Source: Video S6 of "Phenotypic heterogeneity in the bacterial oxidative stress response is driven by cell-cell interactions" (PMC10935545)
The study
The authors grow Escherichia coli in a "mother machine" microfluidic chip, expose them to hydrogen peroxide (H2O2), and follow the stress response, growth and fate of single cells.

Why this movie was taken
It is part of the tests of a sudden, high H2O2 dose. Wild-type cells (non-motile, ΔflhD background) sit in a row of narrow growth trenches, about 25 µm long, each closed at one end (apparently the top of the image, not labelled) and open at the other to flowing medium. Trenches hold different numbers of cells. Only the red channel is shown: constitutive cytoplasmic mKate2, which marks all cell bodies. Cells grow in M9 medium at 37°C, receive 500 µM H2O2 from 0 to 60 min, then medium without H2O2. Propidium iodide, a dye that enters cells with damaged membranes, is added in PBS about 11.5 h after H2O2 removal and appears in the same red channel. The printed clock runs from -30 to 786 min; the methods give 3 min between images. Scale bar 10 µm.

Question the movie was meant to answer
What happens to growth, division and viability of cells in the different trenches during and after the H2O2 pulse?

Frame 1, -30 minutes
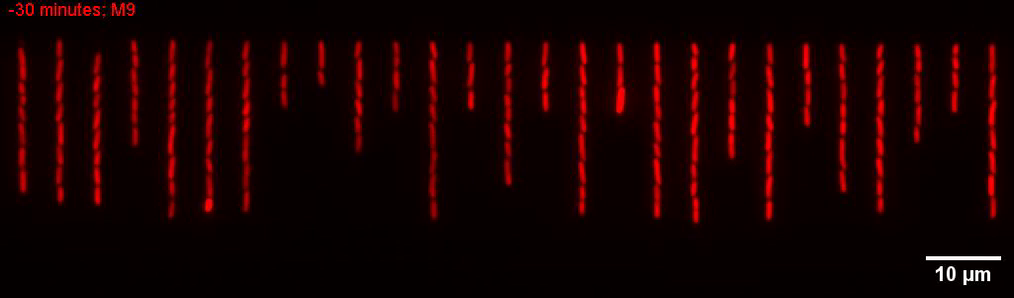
Each trench holds a single-file lineage of E. coli. The mother cell sits at the closed end, and as cells elongate and divide they push their relatives toward the open end, where the flow carries the outermost away. Nutrients, and soon H2O2, must diffuse in from that opening. H2O2 crosses membranes readily and, with intracellular iron, damages DNA and proteins. From other work, E. coli counters it with the peroxidase AhpCF and catalases. OxyR induces AhpCF and the catalase KatG, but that takes minutes, so a sudden 500 µM dose tests the scavenging capacity already present. Cells near the opening could also lower the H2O2 reaching those deeper in, so the varied occupancy of the trenches is a natural test of whether neighbours protect one another.

Thirty minutes before treatment, the cells look like an unstressed, dividing population: short rods, roughly 2–3 µm long, with dark gaps where neighbours meet and no filaments. Cytoplasmic mKate2 fills the cell bodies, with modest differences in brightness, consistent with intact cells. Some trenches hold only two or three cells, while others are packed nearly to the opening. A single frame cannot show growth rate, and mKate2 does not report viability directly, so both must be judged from what follows.

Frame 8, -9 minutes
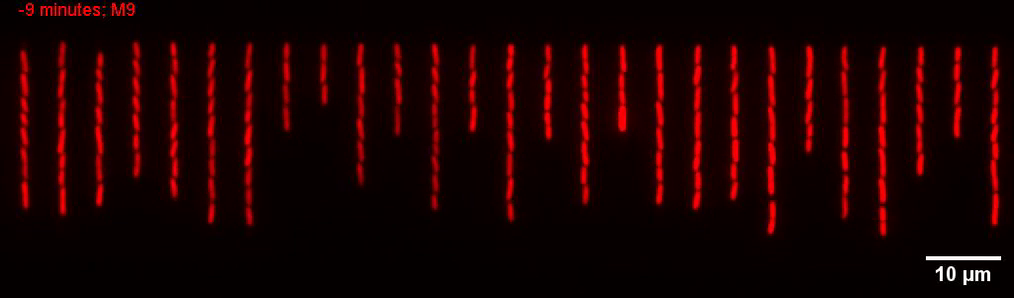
The lineages are growing exponentially at baseline, still without H2O2. In partly filled trenches, where few or no cells are lost, the file lengthens by roughly 30–35% in 21 minutes, a doubling time of about 50 minutes. The proportion is similar for two or three cells and for longer files, as expected if every cell elongates, not just the outermost. New gaps appear as rods divide at ordinary lengths, so growth and septation stay coupled.

In packed trenches growth continues, but cells are lost at the opening: files creep outward, then shorten by about one cell as the flow takes the end cell. Trench occupancy is therefore a balance between growth and washout.

One exception is the wide, bright outermost cell of a short file, which is pushed outward but barely elongates. It is probably growing slowly or arrested before treatment, so its later inactivity could not be blamed on H2O2 alone.

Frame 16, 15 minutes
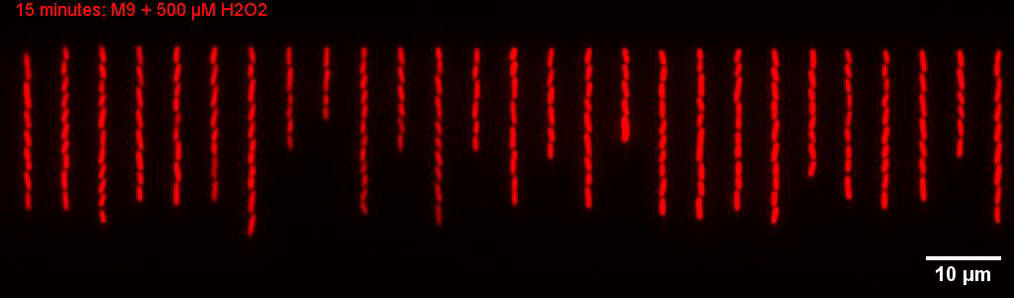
Growth stops almost as soon as H2O2 arrives. Up to 0 min the partly filled files keep extending; within about 3–6 min of exposure, their outermost cells almost stop moving outward, from the two-cell file to longer ones. Packed files also stop creeping, although a few still lose an end cell to the flow. Neighbours therefore give no visible advantage yet: the pulse probably exceeds initial scavenging capacity throughout.

Some rods still divide without lengthening, leaving shorter cells. They were probably already committed to septation, so elongation stops before division does. This speed suggests direct metabolic inhibition rather than a DNA-damage division block, which would let cells lengthen into filaments. From other work, H2O2 inactivates iron-dependent enzymes, including ones for amino-acid synthesis, important in minimal medium.

Cells retain mKate2 without obvious lysis, but that cannot separate reversible arrest from lethal damage. OxyR is probably activated, although stalled metabolism could limit how fast new scavengers are made.

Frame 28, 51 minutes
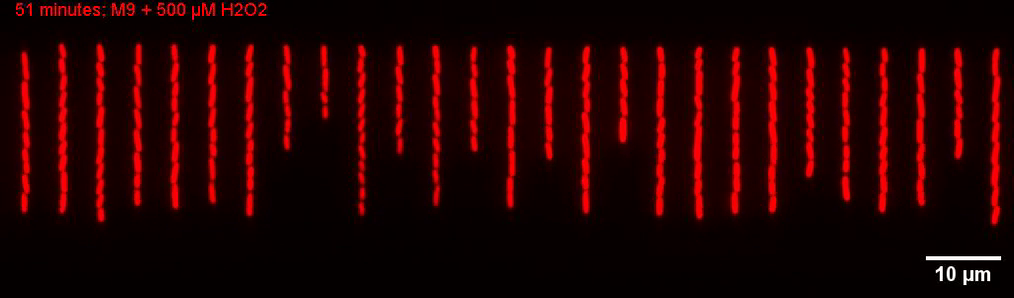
Growth stays arrested through most of the pulse, with no convincing recovery in packed or sparse trenches. The file that began with two cells and most longer ones stay the same length to within a few percent over 36 minutes, where untreated cells would have grown by about 60%. A few packed files lose one end cell to the flow and are not refilled, unlike at baseline, because no growth pushes from behind. If crowded cells are lowering the local H2O2, it is not yet enough to restart elongation.

Yet mKate2 signal rises in nearly every file, in deep cells as much as in those near the opening, with the dimmest files gaining most. Without growth to dilute it, protein made earlier probably keeps maturing and accumulates; some continued synthesis is also possible. The signal was already creeping up before the pulse, so part of the rise may be imaging. It therefore does not prove that translation, or OxyR-driven scavenger production, is running well. In bulk cultures, H2O2 slows translation elongation by up to about 90% by depleting tRNA (PMC6698664). Retained mKate2 and absence of obvious lysis suggest largely intact envelopes, but survival can only be judged after H2O2 is removed.

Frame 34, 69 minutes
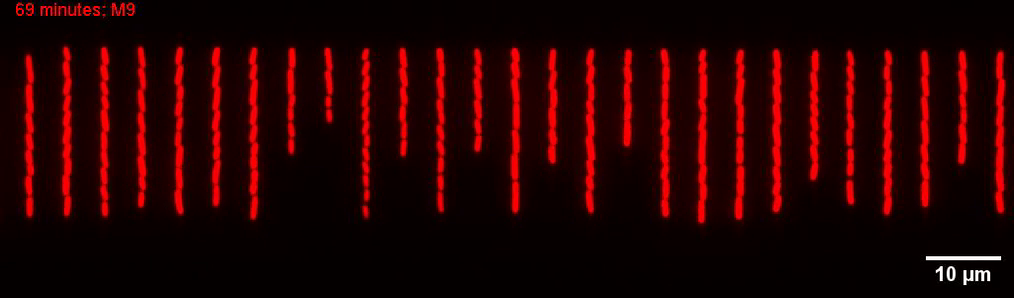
Growth arrest outlasts the H2O2 pulse. By 9 minutes after the switch to clean medium, partly filled files, including the two-cell one, have the same length as before to within about 2%, whereas baseline growth would have added roughly 13% since the switch. Packed files show no outward push either. Two of them lost an end cell to the flow shortly before the switch and have not refilled.

H2O2 should diffuse out of a 25 µm trench within about a second, so once the channel has cleared, residual oxidant is unlikely to explain the lag. More probably, cells must first restore what was damaged: remetallate or rebuild iron-dependent enzymes, reduce oxidized proteins and repair DNA. Nine minutes is short for this, so the pause does not mean death. Retained mKate2 and the absence of visible lysis still fit largely intact envelopes, and crowded trenches have no visible head start yet.

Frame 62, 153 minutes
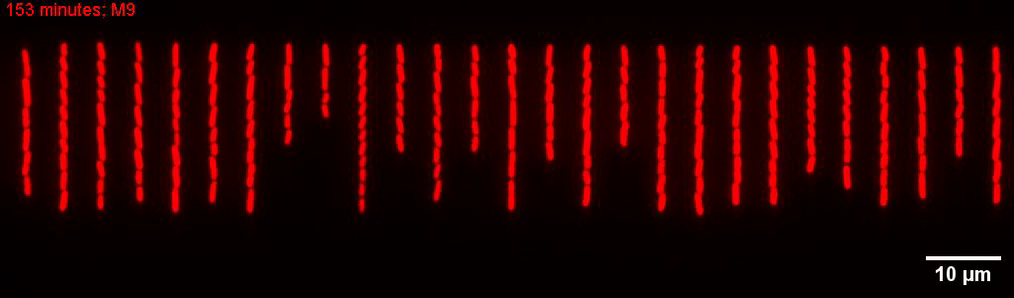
The deepest cell in two lineages has begun to elongate, first detectably at about 120–140 minutes, 60–80 minutes after the switch to clean medium. By 153 minutes its outer end has moved about 0.6–0.8 µm toward the opening in each, and the next cells outward are displaced by about the same distance, so the gain lies almost entirely in the cell at the closed end. That cell was only about 2 µm long, so this is a substantial extension. One of the files is packed; the other is partly filled.

Every other lineage remains arrested. At the baseline rate the partly filled files would have grown about threefold since 69 minutes, but the two-cell file and most others keep the same length within a few percent. One long file lost its end cell before 84 minutes and has not refilled. Several longer files instead shorten slowly by about 5–7% with no obvious cell loss. Closer packing accounts for some of this; slight cell shrinkage, perhaps from falling turgor, is possible.

The arrested cells form no filaments, so they are not elongating behind an SOS division block; biosynthesis or energy supply is probably still impaired. Retained mKate2 argues against gross lysis, but not against death, since a membrane can admit propidium iodide yet hold a 26-kDa protein.

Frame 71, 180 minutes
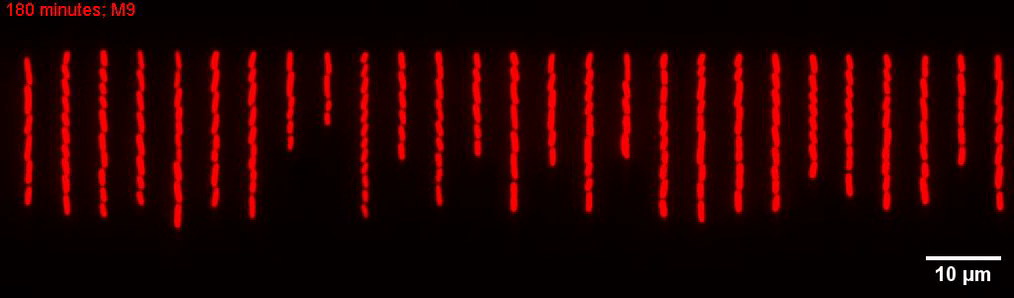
Regrowth gains speed in two lineages, about two hours after H2O2 removal. In a packed file the deepest cell has nearly doubled, from about 2 to 4 µm, and a first constriction appears in it; the outermost cells have moved outward by about 1 µm since 153 minutes. In a partly filled file the deepest cell has gained a little over 1 µm and the whole file about 0.5 µm in the same interval. The siblings beyond are displaced together without lengthening. In the packed file mKate2 also begins to fall at the closed end, as growth starts to dilute it.

All other files, including the two-cell one, stay constant or compact slightly; at the baseline rate they would have lengthened by over a third. Each recovery therefore starts from a single deep cell rather than from a whole lineage recovering together. Repair and renewed biosynthesis probably crossed a threshold in these cells, whose scavenging capacity or damage differed. One recovering file is packed and the other is not, so crowding does not yet predict recovery. The cells still holding mKate2 without growing may be dormant or dead.

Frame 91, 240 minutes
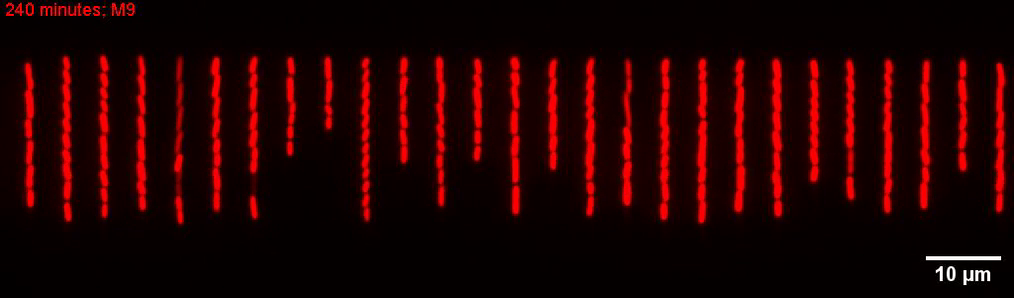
Regrowth is now clear, but only in two files, and in both it comes from the deepest cell. In the partly filled one, the whole file lengthens from about 14.5 to 20 µm. Nearly all the gain comes from the innermost section, which grows about 2.5-fold into long, dim, narrow cells, while the siblings they push outward barely change length. This rate at least matches baseline, so repair ends in near-full biosynthesis within individual lineages. The dimming fits growth diluting the mKate2 that accumulated during arrest. The packed file dims similarly at its closed end and loses outer cells to the flow.

This position fits outer cells consuming H2O2 and lowering the dose reaching the deepest cell. One recovering file is only partly filled and most packed files remain arrested, however, so occupancy does not predict recovery and chance differences between cells may matter as much.

Arrested cells also begin to empty. In another packed file, a cell near the opening loses most of its mKate2 between about 198 and 215 minutes without its file lengthening, and one of the inactive siblings being pushed out of the packed recovering trench empties at about 207–213. Loss this fast in a non-growing cell looks like leakage or lysis rather than dilution.

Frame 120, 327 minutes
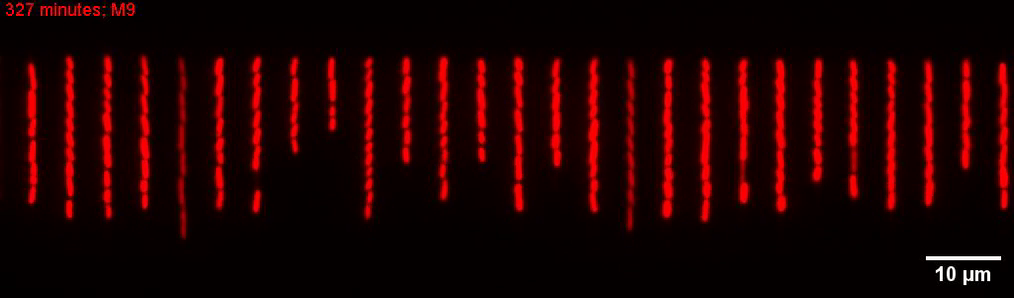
The two recovering lineages have completely repopulated their trenches, so survival in each now rests on descendants of a single deep cell. Their growing cells double in about 34–39 minutes, at least as fast as baseline. The bright, arrested siblings pass to the opening as cargo, and the last of them wash out by about 273 minutes in one file and 291 in the other.

Division has recovered too: the long, narrow cells now split into short rods of about 2–3 µm. The first elongation therefore outran septation only briefly. Their mKate2 falls, then levels off, as expected once synthesis balances dilution.

All other files, including the short ones, show no growth. A few cells near openings instead fade in place, one starting between 282 and 297 minutes, while their outer neighbours barely move. This strengthens the case for envelope failure and delayed death. One rescue came from a packed trench and one from a partly filled one, both from the closed end. That fits shielding by outer cells, but most packed files failed, so crowding alone is not enough.

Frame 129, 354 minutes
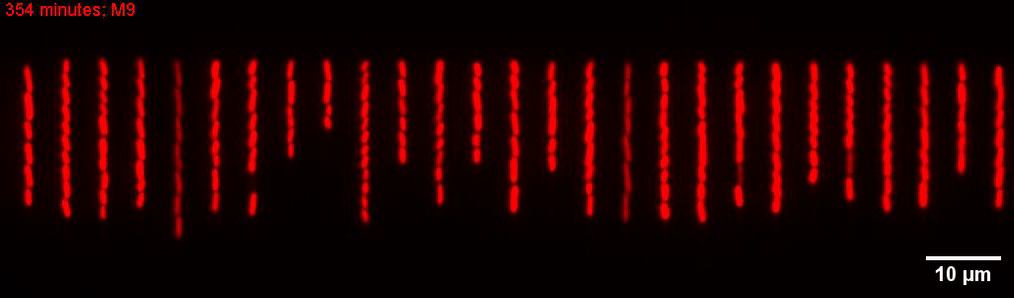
The two surviving lineages are back to steady baseline behaviour, and no third has joined them almost five hours after H2O2 removal. Each recovered file now cycles between growth and washout: it drops by about 2–3 µm, roughly one cell, as the flow takes its end cell, then lengthens again. One regains this loss between 342 and 348 minutes. That is a doubling time of very roughly 35–45 minutes, so the descendants show no lasting growth defect. Their mKate2 stays low and fairly even, consistent with synthesis balancing dilution.

All other files, crowded or sparse, keep their length and mKate2 with no outward push. Survival is therefore divided sharply: a few cells recover fully while the rest stay arrested, with no slow-growing intermediates visible. Nutrients are the same for all, so the block probably lies in damage within the arrested cells. The faded cells near the openings still separate their neighbours, suggesting that their envelopes remain as emptied shells. Propidium iodide must test whether the brighter arrested cells are dead.

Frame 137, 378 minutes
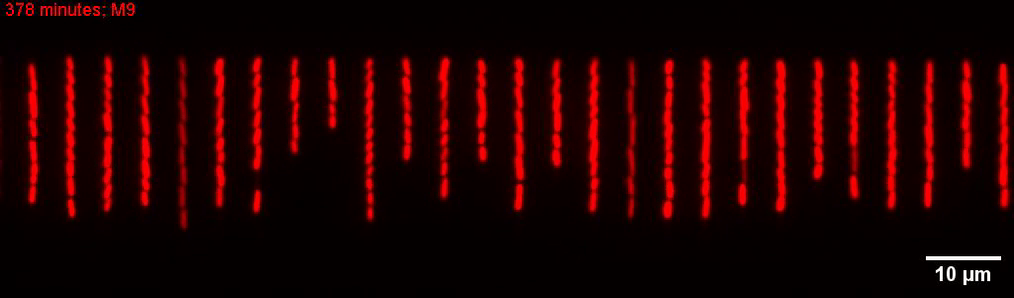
The two surviving lineages keep growing and shedding cells, while every other lineage remains arrested more than five hours after H2O2 removal. Each recovered file loses about 1.5–3 µm to the flow at least twice in 24 minutes, and the two shed cells at different times. Between losses they extend by roughly 9–12% in 6 minutes (363 to 369 minutes), a doubling time of about 35–45 minutes, in line with the earlier estimate. The trenches are therefore full but not static: these clones continuously export progeny, and their dim, even mKate2 fits synthesis balanced by growth dilution.

The arrested files, including the two-cell one, show no sustained lengthening or new washout. Envelope failure is no longer confined to cells near an opening: in one packed file, the third cell from the closed end begins to lose mKate2 at about 350–360 minutes and has lost about a quarter by 378, while both neighbours stay bright and nothing lengthens. This slow decline looks more like leakage than bursting. Elsewhere mKate2 persists because the protein is stable and nothing dilutes it, so brightness here marks lack of growth rather than health. Late recovery looks less likely with time, but deep dormancy is not excluded.

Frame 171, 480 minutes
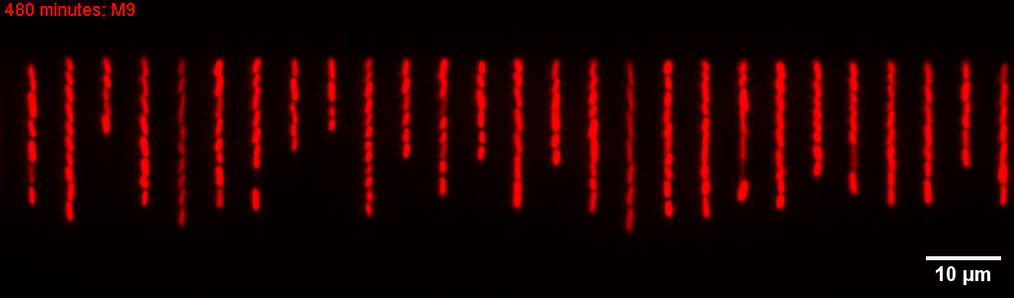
Delayed death is now spreading among the arrested cells, more than five hours after the oxidant was removed. In one packed file, a roughly 4 µm mid-file stretch, probably one or two cells, loses nearly all its mKate2 between 378 and 396 minutes, while the siblings on both sides keep theirs. Dilution is excluded because nothing lengthens, so the envelope has probably ruptured. A faint residue at first still fills the gap, like an emptied shell. The isolated outer cells then drift outward and are gone by about 465 minutes. The inner cells stay put, so this drift is loss of mechanical support, not regrowth.

Elsewhere, a cell next to the outermost one fades by 447 minutes, and in another file fading extends inward to deeper cells. In a further packed file the deepest cell of all fades from about 390 minutes, losing some 40% of its mKate2 by 480, so the closed end does not protect a cell from this fate. Since only some siblings empty, they probably carry unequal damage or differ in envelope maintenance. Trench occupancy can therefore fall without growth.

The two surviving lineages keep cycling between growth and washout, and no third has joined them.

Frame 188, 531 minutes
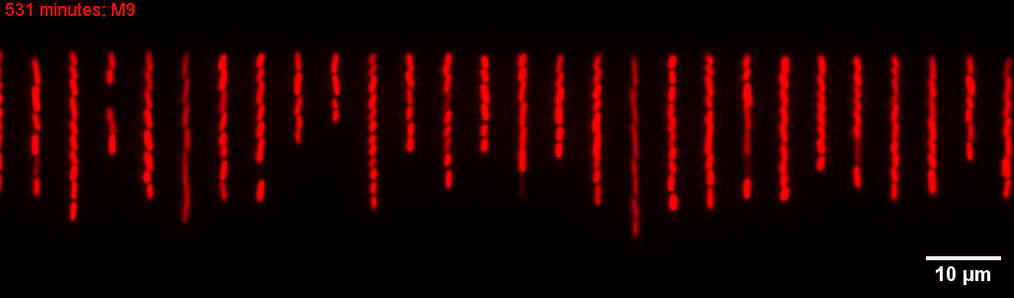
Death continues piecemeal among the arrested cells, and no third lineage has recovered. In one packed file, mKate2 almost vanishes from the outermost 4 µm, one or two cells, between 513 and 522 minutes, leaving a faint shell while the inner siblings stay bright and in place. The sharp loss fits envelope rupture after more than seven hours of stable protein retention since H2O2 was removed; photobleaching would have dimmed the neighbours too.

The file that lost its outer half appears to regrow, stretching from about 10 to 13.5 µm after 498 minutes. Its cells do not elongate, however: the inner and outer groups still total about 10 µm, and the extra length is a dark gap between them, emptier than even the dim survivors. The outer group has therefore probably detached and is drifting steadily outward, perhaps because slightly shrunken cells grip the walls and each other less.

The two surviving lineages keep refilling their trenches after each end-cell loss, while the two-cell file stays static.

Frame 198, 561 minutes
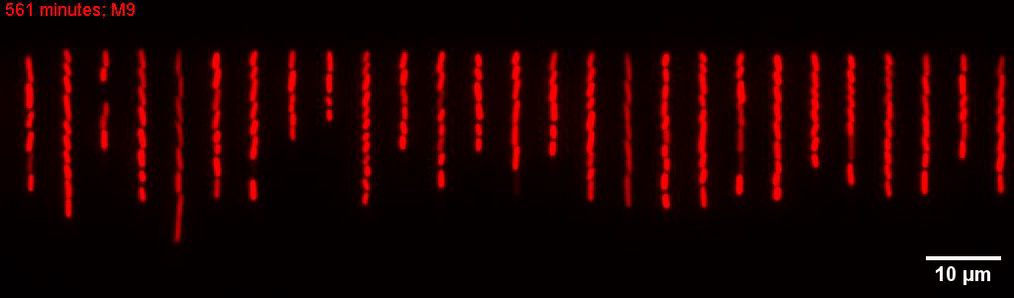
One surviving lineage now shows that recovered growth does not guarantee timely division. By 537 minutes its outermost cell is roughly 10 µm long, several times the usual rod, and protrudes into the channel, where the flow bends it. It stays anchored by its inner part until at least 546 minutes and is gone by 549. No septum is visible, so it is probably a filament, though a chain of unseparated cells is possible. Residual SOS activity or a persistent division defect could explain it, so the return to baseline holds for growth but not for every cell's division.

Elongation itself stays fast: the inner siblings first close the gap behind this cell, then extend the file from about 21 to 25 µm between 552 and 561 minutes. The other survivor keeps alternating regrowth with smaller losses.

Arrested files remain static. In the separated file, the outer group drifts on until the gap reaches about 4 µm near 549 minutes, then reverses and has moved back about 1.5 µm by 561. Growth cannot pull cells inward, so the earlier lengthening was detachment, not recovery.

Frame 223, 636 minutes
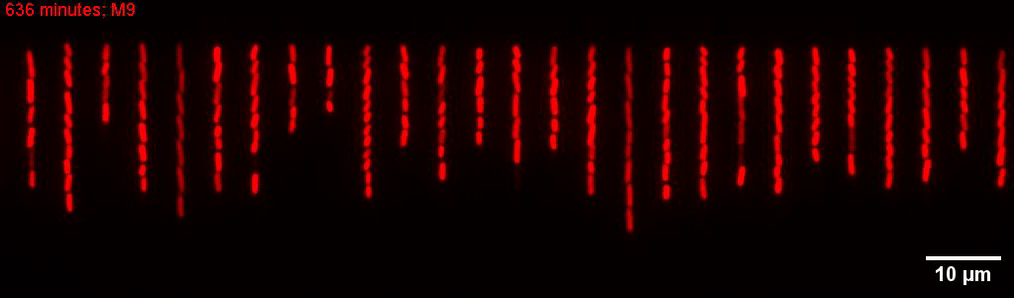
Envelope failure reaches more of the arrested cells. The deepest cell of one packed file starts to lose mKate2 at about 575 minutes, a small cell next to the outermost one in the two-cell file empties by more than half at about 609–615, and a mid-file cell in another short file dims at about 624–630. Their neighbours stay bright, and nothing lengthens. Deep and outer cells, in crowded and sparse trenches, therefore share this fate.

The separated outer group returns to its inner siblings, and the gap has closed by about 588 minutes, leaving the file near 10.5 µm. Its cells do not elongate and stay together through 636. The motion is steady, about 0.1 µm per minute both out and back, so random diffusion fits poorly; slow fluid movement in the trench is a guess.

The two survivors still grow and shed progeny at separate moments. In the one with the suspected filament, another long outermost cell, about 6 µm, is gone by 564 minutes. Cells at its open end are then roughly 2–4 µm, so delayed division affects some descendants rather than the whole lineage. The other survivor refills from about 20 to 24 µm between 600 and 609 minutes and sheds cells repeatedly thereafter. No third lineage recovers.

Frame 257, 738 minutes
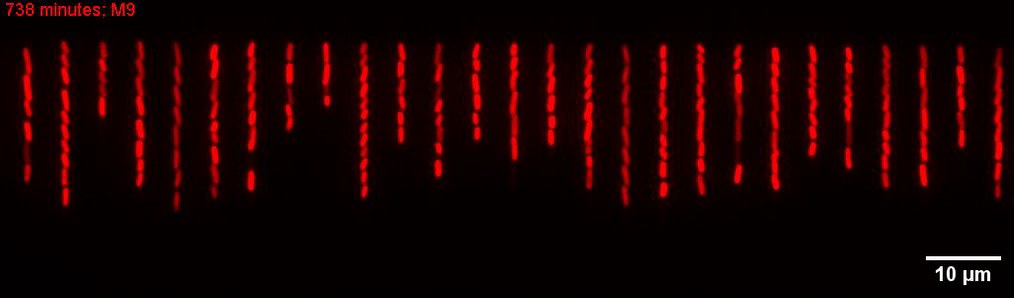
The same two lineages remain the only sustained growers, now more than 11 hours after H2O2 removal, and division in them looks better matched to elongation. One file repeatedly drops to about 19 µm and refills to roughly 22–23 µm. The other ranges between about 20.5 and 24 µm. Both end the interval largely as short, separated rods, averaging about 2.5–3 µm. This fits a division defect that fades as damaged descendants are shed or complete repair. Both clones stay dim, so growth still dilutes their mKate2.

The other files stay arrested. At the open end of two of them, a new, faint, cell-sized body about 2 µm long appears just beyond the outermost cell from about 720 minutes and brightens in place, while the old end cell keeps its length. The file itself is therefore not regrowing; a cell carried along the channel has probably lodged there, though why it brightens gradually is unclear.

The decay of the arrested cells is mostly slow. One deep cell dims gradually over the whole interval. In two files, at about 660 and 705 minutes, the narrow dark gap between neighbours abruptly fills with mKate2 without any lengthening, perhaps because protein spread into a shrunken-away cell end as a membrane gave way. The medium is still M9, so propidium iodide has yet to test whether the bright cells are dead.

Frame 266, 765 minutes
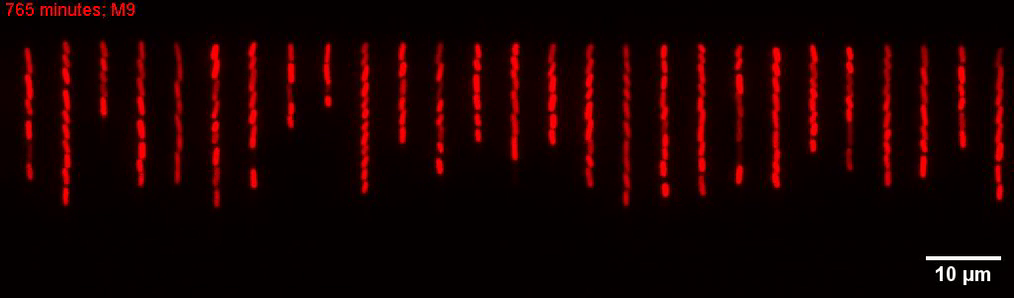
The two surviving lineages keep growing and shedding progeny at separate moments. One file rises and falls near 22–24 µm, then drops to about 18.5 µm between 762 and 765 minutes as the flow takes an end cell. Its cells lengthen to about 3–5 µm in this interval, at most about twice the usual rod, and constrictions or gaps still mark them off, so septation lags a little but no filament forms.

Delayed death also continues. In one arrested file, two adjacent deep cells each lose about a quarter of their mKate2, at about 738–744 and then 747–753 minutes, and the outermost cell loses some 40% within a few minutes at about 755–760. The siblings between keep theirs, fitting separate envelope failures in cells that had held their protein for over eleven hours.

At the open ends of two other arrested files, the small cell-sized bodies that recently appeared keep brightening and are now distinct cells. The deep cells and the original end cells do not lengthen, so these are probably newcomers lodged against the file rather than late regrowth. Most other files remain static.

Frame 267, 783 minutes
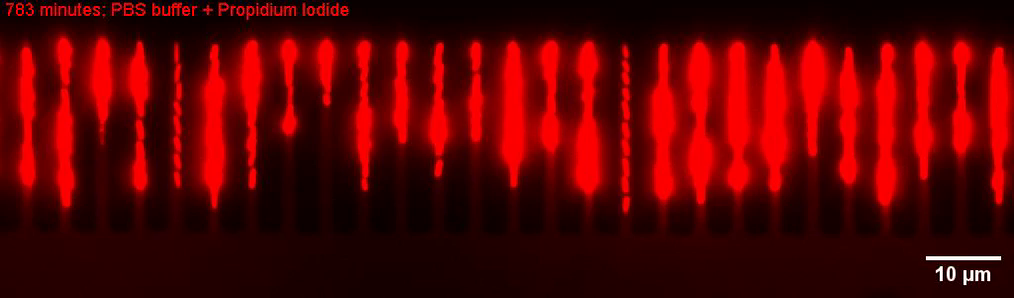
Propidium iodide now separates the lineages: only the two regrown clones exclude it along their whole length, remaining chains of thin, dim, distinct rods. Every other file, crowded or sparse, contains strongly stained cells. Their membranes have become permeable, letting the dye bind DNA and RNA. The apparent swelling is glow from this intense signal, so stained cells cannot be counted reliably.

Many of these cells kept bright mKate2 until 765 minutes, confirming that a membrane can fail as a barrier to small molecules while retaining protein. Retained mKate2 was therefore weak evidence for intact envelopes, though this late test cannot date the failure. Faded stretches also stain, including a faint outermost shell in one file, so emptied cells still hold nucleic acid.

Most arrested files also retain narrow, weakly stained sections, including the outer cell of the two-cell file, several outer cells of one packed file, and the cells that had lodged late at two open ends. Apart from those newcomers, these may be dormant, or dead with intact membranes. One fully dye-free clone arose in a packed trench and one in a trench only partly filled when H2O2 arrived, so occupancy alone does not predict who survives.

